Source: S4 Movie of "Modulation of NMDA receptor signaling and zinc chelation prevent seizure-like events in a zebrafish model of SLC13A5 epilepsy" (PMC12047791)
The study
The authors use CRISPR/Cas9 to mutate slc13a5a and slc13a5b, the two zebrafish paralogs of the human citrate transporter gene SLC13A5, and examine larval behaviour, brain and neuronal activity.

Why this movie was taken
It is part of live calcium imaging comparing mutants with wild-type siblings in different brain regions. This larva is a 3 days post fertilization slc13a5a−/−;slc13a5b−/− double mutant, untreated with drugs under test; the region is given as forebrain. S3 Movie is the wild-type counterpart. Neurons express the calcium sensor H2B-GCaMP6s under elavl3 (green, brighter when calcium rises; the H2B tag targets it to nuclei). Larvae were raised in PTU to prevent pigment, immobilised with α-bungarotoxin and tricaine, and embedded in agarose. Single panel, single confocal plane, 10X. Recordings were made at 9.6 frames per second for about 5 min; the caption says 1,000 fps, and how the file's 360 frames map to real time is not stated. No clock, scale bar or anatomical labels are visible in the supplied frames.

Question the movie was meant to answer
What calcium activity do forebrain neurons of the double mutant show, in how often signals change and by how much, for comparison with wild type?

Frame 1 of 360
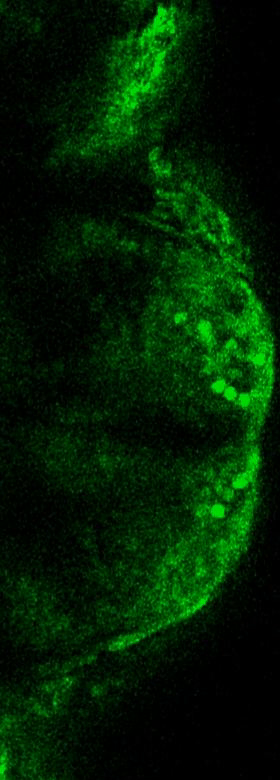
The larval forebrain at 3 days is a young network of newly differentiated neurons. When these neurons fire, calcium enters through voltage-gated channels and glutamate receptors, and part of that rise reaches the nucleus, where H2B-GCaMP6s reports it. Nuclear signals lag spiking and decay over seconds, so each flash reflects a burst rather than single spikes. Slc13a5 normally imports citrate, which feeds metabolism; outside the cell, citrate also binds zinc, a brake on NMDA receptors. Losing both paralogs could therefore alter energy supply and excitability, and the recording asks how often and how strongly these neurons signal. α-Bungarotoxin blocks neuromuscular transmission, while tricaine, a sodium-channel blocker, may damp firing.

Neurons here start at very unequal sensor levels: a handful of round nuclei shine strongly among dim neighbours, clustered near the rounded edge of the tissue on both sides of a dark gap. The gap is probably the midline between paired forebrain lobes, though the superficial clusters could include olfactory neurons. The bright nuclei may hold raised calcium or simply express more sensor; one frame cannot separate these. The diffuse rim may be out-of-focus or skin fluorescence, so only changes within individual nuclei will reveal activity.

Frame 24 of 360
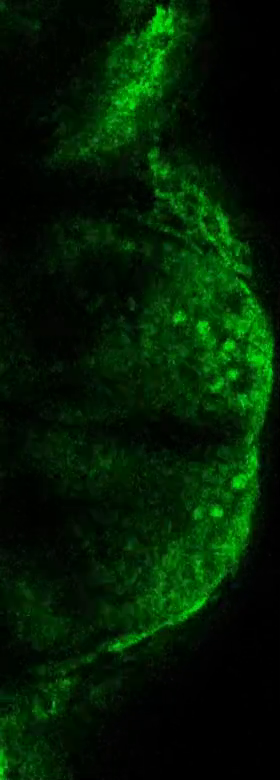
One forebrain neuron is clearly coming down from a calcium rise that began before the recording. In the chain of three bright nuclei beside the midline gap, the middle one loses more than half its signal by about frame 21. The neighbour on its deep side loses under a third, and the one nearest the gap about 15%. Pumps and exchangers probably clear calcium from the cytoplasm, nuclear calcium follows, and the slow sensor releases its bound ions. Raised calcium is therefore well supported for the middle cell. The smaller losses in its neighbours are harder to read, because the surrounding tissue also dims slightly and bleaching could add to them.

A neuron just beside the chain does the opposite: its nucleus brightens by about 45% within the first ten frames and stays bright, as expected if it starts a burst. Uniform bleaching cannot explain opposite changes in such close neighbours. Across the gap, the brightest nucleus weakens modestly and the dim one beside it holds nearly level, so that pair gives little evidence of firing. Nuclei farther from the midline mostly hold steady, consistent with baseline sensor level or sustained calcium. So far activity looks sparse and local, with no forebrain-wide synchronous surge. Unknown playback timing prevents estimating decay rates.

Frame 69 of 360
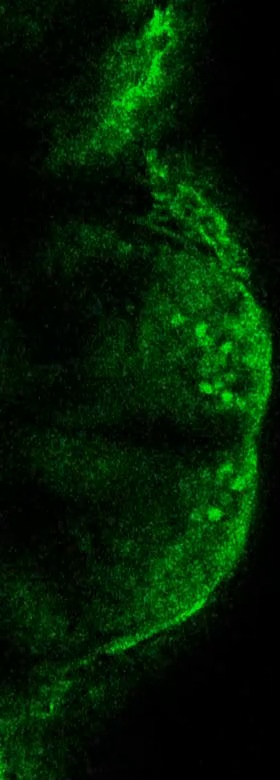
A small group of forebrain neurons beside the midline becomes active almost together, then each follows its own course. A previously dim neuron just deep to the chain triples its nuclear signal between about frames 23 and 39. The chain's middle cell, quiet since its first decline, re-ignites over nearly the same frames. The other two chain cells brighten only slightly. The deep neuron then holds a high signal to the end of this interval, while the middle cell dips near frame 51, flares again around frame 61 and starts to fade. The chain cell nearest the gap dims. Near-simultaneous onsets suggest shared input, and the different durations suggest that each cell's own firing then sets its signal.

Across the midline, a neuron near the edge more than doubles its signal at about frames 37–46 and then declines. The cell just deep to it follows roughly ten frames later and also fades. Shared input or a commissural connection might link the two sides, but one coincidence could be chance.

The neuron beside the chain that had been active loses signal as this cluster switches on, and deeper neurons keep theirs, so a focal shift is an unlikely cause. The mutant's activity remains sparse, with no lobe-wide discharge; whether this exceeds wild type needs the sibling recording.

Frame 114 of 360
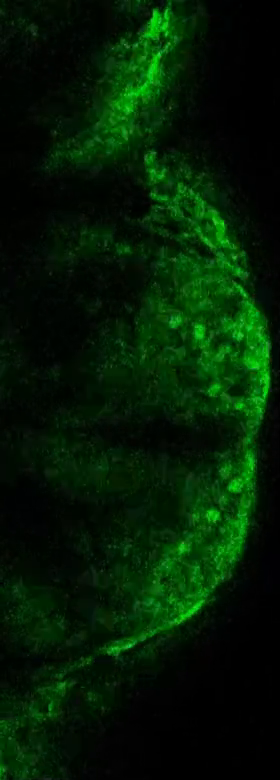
Several forebrain neurons hold their calcium signal for a while and then lose it within about twenty frames of each other, which could mean that shared drive ends or simply that separate bursts stop at similar times. In the lobe that was active before, the neuron just deep to the chain falls by about two thirds after frame 95. The chain's middle cell, which had briefly rebounded near frame 98, loses half its signal. A neuron midway to the edge, bright until then, drops by about 40%. The neuron beside the chain dims, fires again around frame 92 and dims once more. Across the gap, a small neuron that switched on near frame 70 also declines.

Other nuclei lying among these, including the chain cell nearest the gap, the deepest pair and the brightest neuron across the midline, change by less than a tenth. That mixture argues against bleaching or a focal shift, so the losses probably reflect firing that stops and calcium that is cleared.

While these neurons go quiet, one deeper and more lateral across the midline fires twice, peaking near frame 83 and again at the end. Activity is thus passing between a few cells, with no lobe-wide discharge.

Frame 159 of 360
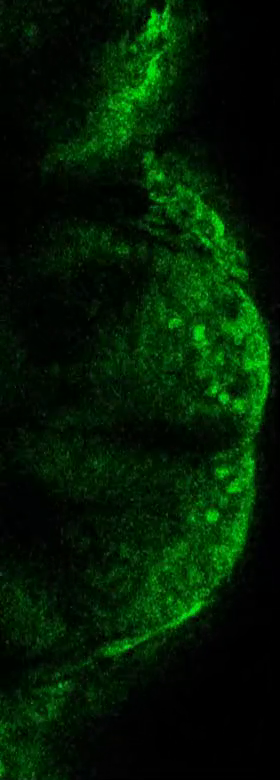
Individual forebrain neurons fire while most others are steady, first far across the midline and then in the chain. The lateral neuron that had just fired falls, bursts again around frame 142 and fades by about frame 156. A second neuron, still farther from the midline, gives one short burst that peaks near frame 133 and is gone within some 15 frames. Such brief rises and slower falls are what a burst followed by calcium clearance should produce in a nuclear sensor.

At the end of the interval, the middle cell of the original chain switches on, doubling its signal within about six frames after some thirty frames at low level. The chain cells on either side show no matching jump, so the burst looks like that cell's own drive rather than a local wave. The neuron midway to the edge, meanwhile, completes its decline and stays dim.

Deeper in the lobe, the two persistent neurons stay visible, one of them bright. Sustained brightness could mean repeated bursts that outpace calcium clearance, or simply high sensor expression. Across the gap, the brightest neuron also holds its signal. Activity in this mutant remains sparse, with no lobe-wide discharge.

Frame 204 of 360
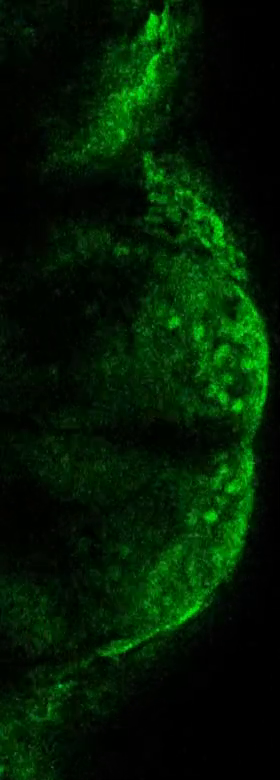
Active forebrain neurons come down from their calcium peaks while others switch on, so activity still changes cell by cell. The bright neuron deep in the lobe holds its plateau, loses about a quarter of its signal between frames 170 and 182, then regains roughly half of that loss. The drop and partial recovery favour real calcium activity over high sensor expression alone. The deepest neuron beside it changes little, so a focal shift affecting the whole lobe is unlikely.

Beside the midline, the middle cell of the chain peaks near frame 167 and then declines steadily, losing more than a third of its signal, while the neighbour nearest the gap ends as the brightest of the three.

Three quiet neurons switch on as the middle cell fades. Across the gap, the cell just deep to the edge pair doubles its signal between about frames 171 and 189 and keeps it. In the first lobe, the neuron beside the chain and the one midway to the edge, both dim for many frames, rise together from about frame 190. Their near-simultaneous start could reflect shared input, although one coincidence cannot show it. The brightest neuron across the gap weakens only slightly. No lobe-wide discharge appears.

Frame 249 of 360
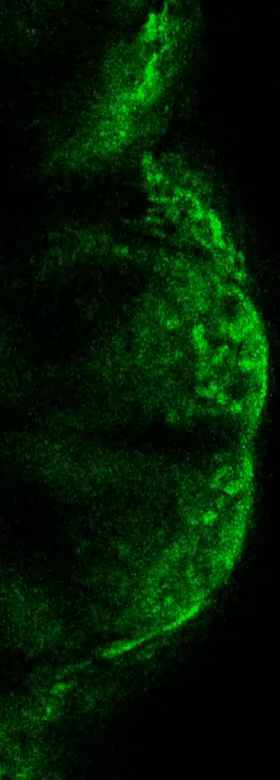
Activity shifts between neighbouring forebrain neurons, some falling quiet as others next to them become active. Near the gap and well back from the edge, a nucleus hardly visible until now more than doubles its signal between about frames 204 and 221 and keeps it, so the active set includes a new neuron. The neuron beside the chain peaks near frame 209 and fades. The one midway to the edge stays bright until about frame 232 and then falls.

Deep in the lobe, the neuron that had partly recovered dims from about frame 227, then brightens again by the end. As it does, signal builds on its midline-facing side, and one round nucleus becomes an elongated pair, probably because the adjoining neuron has started a burst. The deepest neuron beside them dips slightly and returns.

The neuron just deep to the chain, silent for about a hundred frames, triples its signal between about frames 222 and 237 and then weakens. The chain's middle cell ends dimmer, while the cell nearest the gap holds.

Across the gap, the brightest neuron is steady. Three active nuclei nearer the midline lie around a dim centre, so the cluster resembles a ring at the end. No lobe-wide discharge appears.

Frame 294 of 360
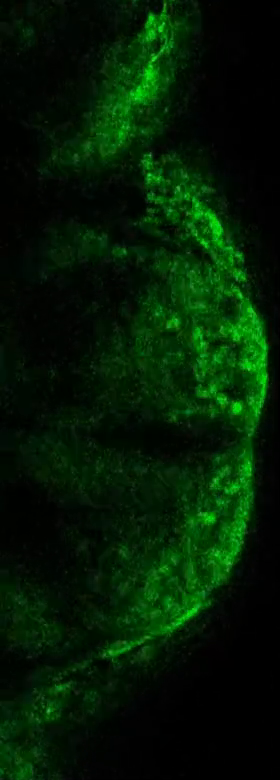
Forebrain neurons again trade activity cell by cell. Across the gap, a neuron deeper and farther from the midline than the brightest one more than doubles its signal, peaks near frame 258 and is back to baseline by about frame 273. A rise and fall this compact, in a nucleus that neighbours do not follow, is probably a single short burst with calcium clearance after it. The same position fired several bursts earlier, so this neuron seems to fire repeatedly with quiet gaps.

Beside the midline, the neuron just deep to the chain flares again at about frame 258, the peak of that burst across the gap. It then declines, with small rebounds. The chain's middle cell fluctuates modestly and the cell nearest the gap brightens gradually to become the strongest, so the chain does not rise as a unit.

Deep in the lobe, the elongated pair fades over about frames 255–273, one member more than the other, and partly recovers. The deepest neuron holds its signal, with a small rise in the second half. Across the gap, one nucleus of the ring-like cluster dims near frame 262 and flares near 278, so the ring's changing outline follows one cell's calcium. No lobe-wide discharge appears.

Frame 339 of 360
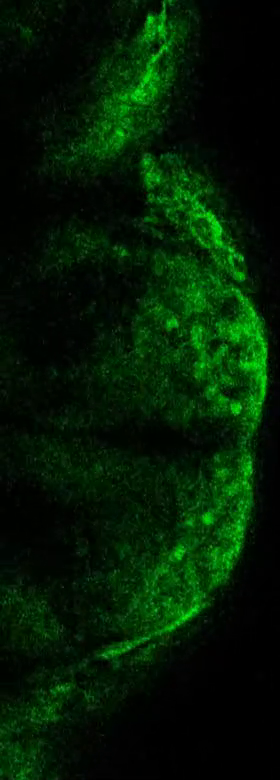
Some forebrain neurons return to baseline while one across the midline gradually becomes active. The neuron just deep to the chain loses its remaining signal by about frame 308 and stays dark, so its second active period is over. Across the gap, the cluster nearer the midline breaks up: its deep member falls by more than half between about frames 305 and 323, and the neighbour nearest the edge also dims. The neuron between them and the midline stays visible, so neighbours do not share one calcium level.

Farther from the midline, the neuron that fired a short burst in the last interval climbs again from about frame 308 and reaches its peak at the end. This rise is slower than its earlier one, as expected if spikes accumulate calcium over a longer period rather than in one brief burst.

In the other lobe, the deepest neuron remains distinct throughout. The elongated pair brightens early and then weakens, probably another burst followed by clearance. The chain cell nearest the gap holds its highest level so far until a late drop of under a tenth, too small to interpret. Activity remains sparse and local, with no lobe-wide discharge.

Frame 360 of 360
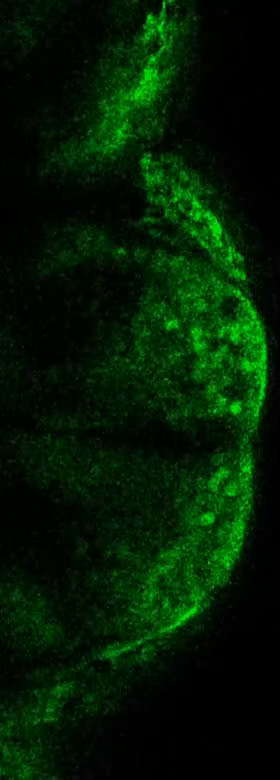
The neuron across the midline that had just peaked comes down gradually, losing about a quarter of its signal by the end, as expected when firing slows and calcium is cleared. Nearer the midline in the same lobe, a cell that had gone quiet switches on again between about frames 341 and 350, rising by roughly two thirds, and stays active. Its return rebuilds the ring-like cluster. Its immediate neighbours and the brightest neuron do not rise with it, and the brightest one declines slightly. Renewed firing of that one cell is therefore more likely than a focal shift.

In the other lobe, the deepest neuron shows only a small dip and recovery. The midline-facing member of the elongated pair dims and returns, so the pair looks compact midway and long again. The chain cell nearest the gap recovers from its drop of under a tenth and remains the brightest of its group.

Across the recording, this mutant shows sparse, mostly asynchronous signals without a lobe-wide discharge. Different neurons repeat bursts at their own times while others keep a plateau, and judging how unusual that is requires the wild-type sibling.

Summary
Forebrain neurons that fire in bursts take up calcium, and part of that rise reaches the nucleus, where H2B-GCaMP6s reports it slowly. Pumps and exchangers then clear it. In this double mutant, signal was concentrated in superficial nuclei near the front edge of both lobes, beside the probable midline. Times are frame numbers, because the real interval is unknown.

Of the three chain nuclei bright at the start, the middle one lost over half its signal by frame 21. It fired again with a neuron just deep to the chain at about 25–40. Both went quiet by 118, together with at least three others. The middle cell fired again at 155–161, and the deep one at 222–237 and 258. Across the midline, a lateral neuron peaked near 83, 115, 142, 258 and 340, and another fired once near 133. Further cells switched on at 171–212. The chain cell nearest the gap was still bright at 360.

The tissue slid gradually, by less than a nuclear diameter in each direction, and the plane may have drifted slowly. The abrupt events were confined to single nuclei while neighbours held steady, so movement does not explain them.

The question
The movie answers this partly. Forebrain neurons of this mutant show sparse nuclear signals, mostly cell by cell. The joint fall at 95–118 was real but included only some neurons, and overlap among the traced cells after the opening frames was no greater than chance timing would give. No lobe-wide discharge appears in this plane.

The wild-type recording, S3 Movie, shows a similar set of superficial nuclei, mostly steady or slowly fading. Counted identically, rises above half of a nucleus's own baseline numbered 26 in 13 of 65 mutant nuclei and 12 in 7 of 69 wild-type nuclei. At a looser threshold of 30%, it was 50 against 36, in 19 nuclei each. In these two larvae, mutant nuclei therefore signalled more often and made more large rises. One larva per genotype, different planes and a dimmer wild-type recording cannot establish a genotype effect.

Amplitudes are lower limits for the brightest nuclei, which reach the display ceiling in both movies. Real rates are unknown, but the fastest falls halve in roughly 6–10 frames, while H2B-GCaMP6s decays over 3.5–4.1 s (PMC8154985). So 1,000 fps is not credible, and even 9.6 fps looks too fast; the frames are probably a time-compressed subset. Tricaine quickly reduced forebrain activity in 4-day larvae (PMC11458748), so absence of a discharge does not rule out seizures.

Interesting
1. Most nuclei that are bright at the start fade over the first 30 frames, and wild-type nuclei do too. That general fade probably reflects bleaching or a response to scan onset, not the mutation. The middle chain cell's deeper loss and later re-ignition look like firing. Confidence is moderate. Repeated scan onsets, two-photon excitation and a calcium-insensitive nuclear marker would separate the causes.

2. One lateral neuron across the midline burst at least five times at unequal intervals, and the chain's middle cell also fired repeatedly. Intrinsic bursting, or loss of a zinc brake on NMDA receptors, could favour recurrence. The zinc link is a hypothesis (PMC6155422) that this movie does not test. Confidence that the bursts recur is high, in the cause low. The same cells' recurrence with zinc or NMDA blockers, and in wild-type siblings, would test it.

3. Some nuclei keep a long plateau, including the chain cell nearest the gap. Wild-type larvae have such nuclei too, so high sensor expression or repeated firing is more likely than slow clearance from limited energy. Identity is also open: these could be olfactory bulb or pallial neurons. Decay after a matched evoked burst with a reference marker, and atlas registration, could decide.

